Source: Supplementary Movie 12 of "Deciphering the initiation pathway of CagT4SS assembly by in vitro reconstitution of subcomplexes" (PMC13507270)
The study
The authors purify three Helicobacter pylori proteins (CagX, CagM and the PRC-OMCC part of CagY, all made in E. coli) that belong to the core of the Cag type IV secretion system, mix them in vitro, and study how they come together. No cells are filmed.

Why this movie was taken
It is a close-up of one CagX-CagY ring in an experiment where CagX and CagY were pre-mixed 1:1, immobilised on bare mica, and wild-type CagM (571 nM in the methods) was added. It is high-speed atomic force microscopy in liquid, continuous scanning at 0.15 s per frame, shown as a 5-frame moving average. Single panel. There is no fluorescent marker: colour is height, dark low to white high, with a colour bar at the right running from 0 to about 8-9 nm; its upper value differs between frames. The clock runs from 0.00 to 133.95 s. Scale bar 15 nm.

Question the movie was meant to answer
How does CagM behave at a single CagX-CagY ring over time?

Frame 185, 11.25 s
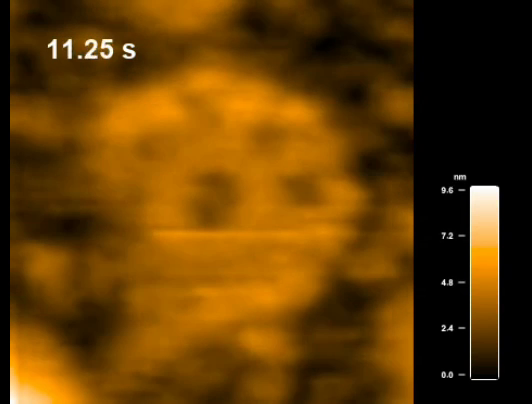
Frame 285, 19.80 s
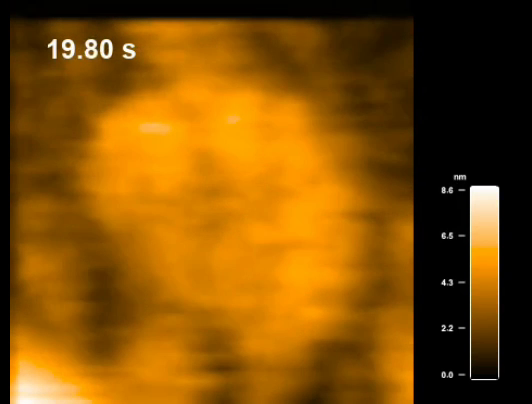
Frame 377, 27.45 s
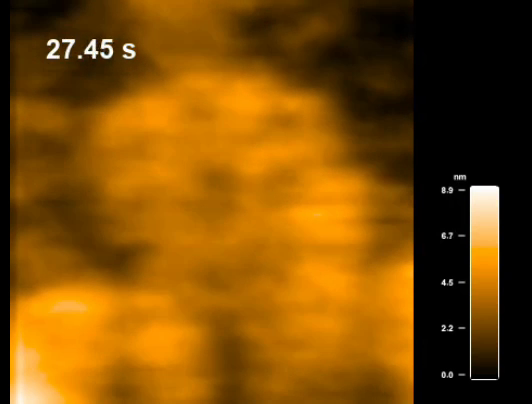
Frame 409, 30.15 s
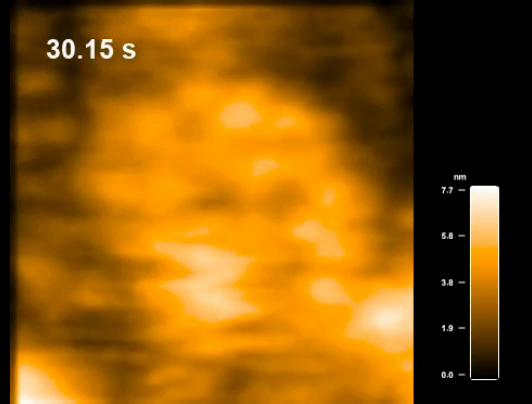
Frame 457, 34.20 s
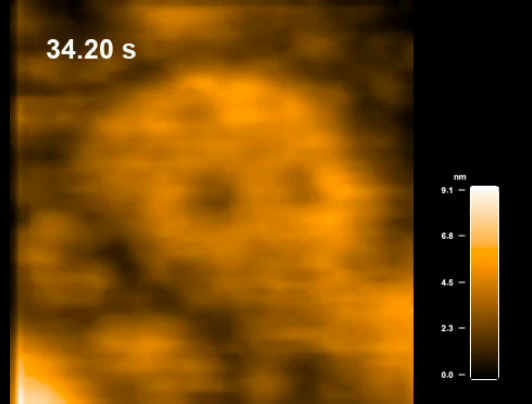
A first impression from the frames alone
The rim seems to be lost as one arc retracting around the ring, from an open end towards the upper rim. The main losses fall in angular order. The flank nearer the mass empties at about 10-11 s, the base at about 16 s, the lower side flank by about 34-35 s and the side flank at 36 s. At 11.85 s the base is still joined to the side flank after its other neighbour has gone, and at 19.80 s the remaining arc ends at the lower side flank. The upper rim, furthest from the gap, is never cleared. Independent CagM binding at equal sites would give losses in random order. This order fits lateral contacts between neighbouring CagM molecules, with end subunits leaving first. It is not clean: segments partly refill at 18 and 30 s, and contact with the tip or mica could set an order too. One ring gives only one sequence.

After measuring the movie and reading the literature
One side of a protein ring empties stepwise
On one bacterial protein ring filmed with a scanning tip, five losses open one side of the outer CagM rim while the upper side stays filled, but the ring refills part-way and only the last two losses follow the order of an arc shrinking from its end; the cause is untested.

What could not be tested comes first. The movie shows one ring under a 5-frame average, with no raw frames, no change of tip force or scan direction, and the mutant control (Movie 16) unopened. The cause of the losses is therefore open.

CagM forms the outer rim on a CagX-CagY scaffold. The first reader saw the rim disappear around the ring and proposed one arc retracting from an open end, as if neighbouring CagM molecules hold each other. I unwrapped the rim by angle against the inner collar.

Much of the geometry is right. Five losses occur between 10 and 36 s. All four after the first adjoin the gap already open, and the upper arc is filled in 99.9% of samples from 2.5 to 134 s. This adjacency is weak support, since all labile material lies in one continuous zone.

The single retraction is not right. At 16 s the base did not go alone: the base and right flank, about 120 degrees, fell together. The free end fell last, by about 0.3 s, in 16 of 16 analyses of that one event, though this is only two raw frames. The right flank refilled by 17.7 s. Only the last two losses, at 34 and 35.7 s, run clearly end first, while a mobile mass touched that side.

Steps differ in size. Two of five losses are clearly wide, one is confounded by a high patch, and two are about 40 degrees, perhaps one or two subunits after blurring. Sector losses show no excess at gap edges in any of six grids and fall below the shuffled range in five, but that test scores neighbours falling together as interior losses. It does not overturn the four of four adjacent events.

The tip is a suspect, not a proven cause. Scan-line spikes coincide with three of six changes (p=0.04; p=0.09 in a wider window), which is two of five losses and one refill; the largest loss has none. The authors say tip contact perturbs this equilibrium, and HS-AFM can detach streptavidin from biotin.

No opened movie repeats the sequence, and none of the five is a fair test.

The source paper reports ring openings and 4.2-fold higher binding beside an occupied sector, and suggests CagM contacts. Loss order was not found in the passages read; images of Figs. 5b and 6f were not available. What remains is a description of steps in one ring: consistent with linked CagM, with tip removal, or both.

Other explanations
1. End-first retraction through lateral CagM contacts (about 20%). FOR: 4 of 4 later losses adjoin the gap; losses 4-5 are end-first; upper arc never opens inside. AGAINST: loss 2 took base and right flank together, free end last; refill; no gap-edge excess; one ring and few blocks, so the order is easily met by chance.
2. Removal by the tip or by contact with passing masses (about 40%, may underlie the best reading). FOR: spike at loss 1 and around loss 3, mass touching the lower right at losses 4-5. AGAINST: 3 of 5 losses without a spike, p depends on the window.
3. Tip-free release and rebinding of linked CagM oligomers (about 25%, also may underlie it). FOR: wide losses and refills beside the held arc; published neighbour effect on binding. AGAINST: no control without the tip; only 2 of 5 losses are clearly wide.
4. Independent binding at equal sites: disfavoured in this ring, since neighbours change together and one arc is permanent; unequal sites or local surface contact are not excluded.
5. Pure imaging artefact (<10% for losses 1 and 2): visible by eye, and loss 2 timing survives centre, radius and scaling changes. Blur at 15.6-16.3 s and bright patches at 30-31 s weaken exact timing.
6. Scan order within a frame: cannot set an order over 25 s, but may contribute to the 0.3 s lag.

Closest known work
Nearest opened: PMC13507270 (source): same rings, reported openings and a positive neighbour effect on BINDING. Left as new: only the step-by-step description of losses in one ring; not a mechanism.
PMC7496922 (opened in passages): HS-AFM tip detaches streptavidin from biotin, depending on line rate; same possible tip effect, no ring.
PMC5684232 (opened, one abstract passage returned): HS-AFM disassembly of proteasome alpha7 double rings by cracking between stacked rings; not loss along one rim.
Search entries only, not opened: PMC7914567 (FtsZ filaments), PMC4841516 (listeriolysin arcs), PMC11024343 and PMC7511236 (Cag core-complex structures).

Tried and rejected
Drift, radius and scaling as cause of loss 2: rejected (16 of 16 choices). Gap-edge excess of sector losses: not found in 6 of 6 grids; below the null in 5, but biased by simultaneous neighbours. Gap-edge gains: within the null in 5 of 6 grids, below it in one 14-sector grid, so no growth preference shown. Image-wide streak metric did not single out losses. Spike coincidence: 3 of 6, borderline and window-dependent. The paper was searched at a check, before measuring, so the work was not blind.

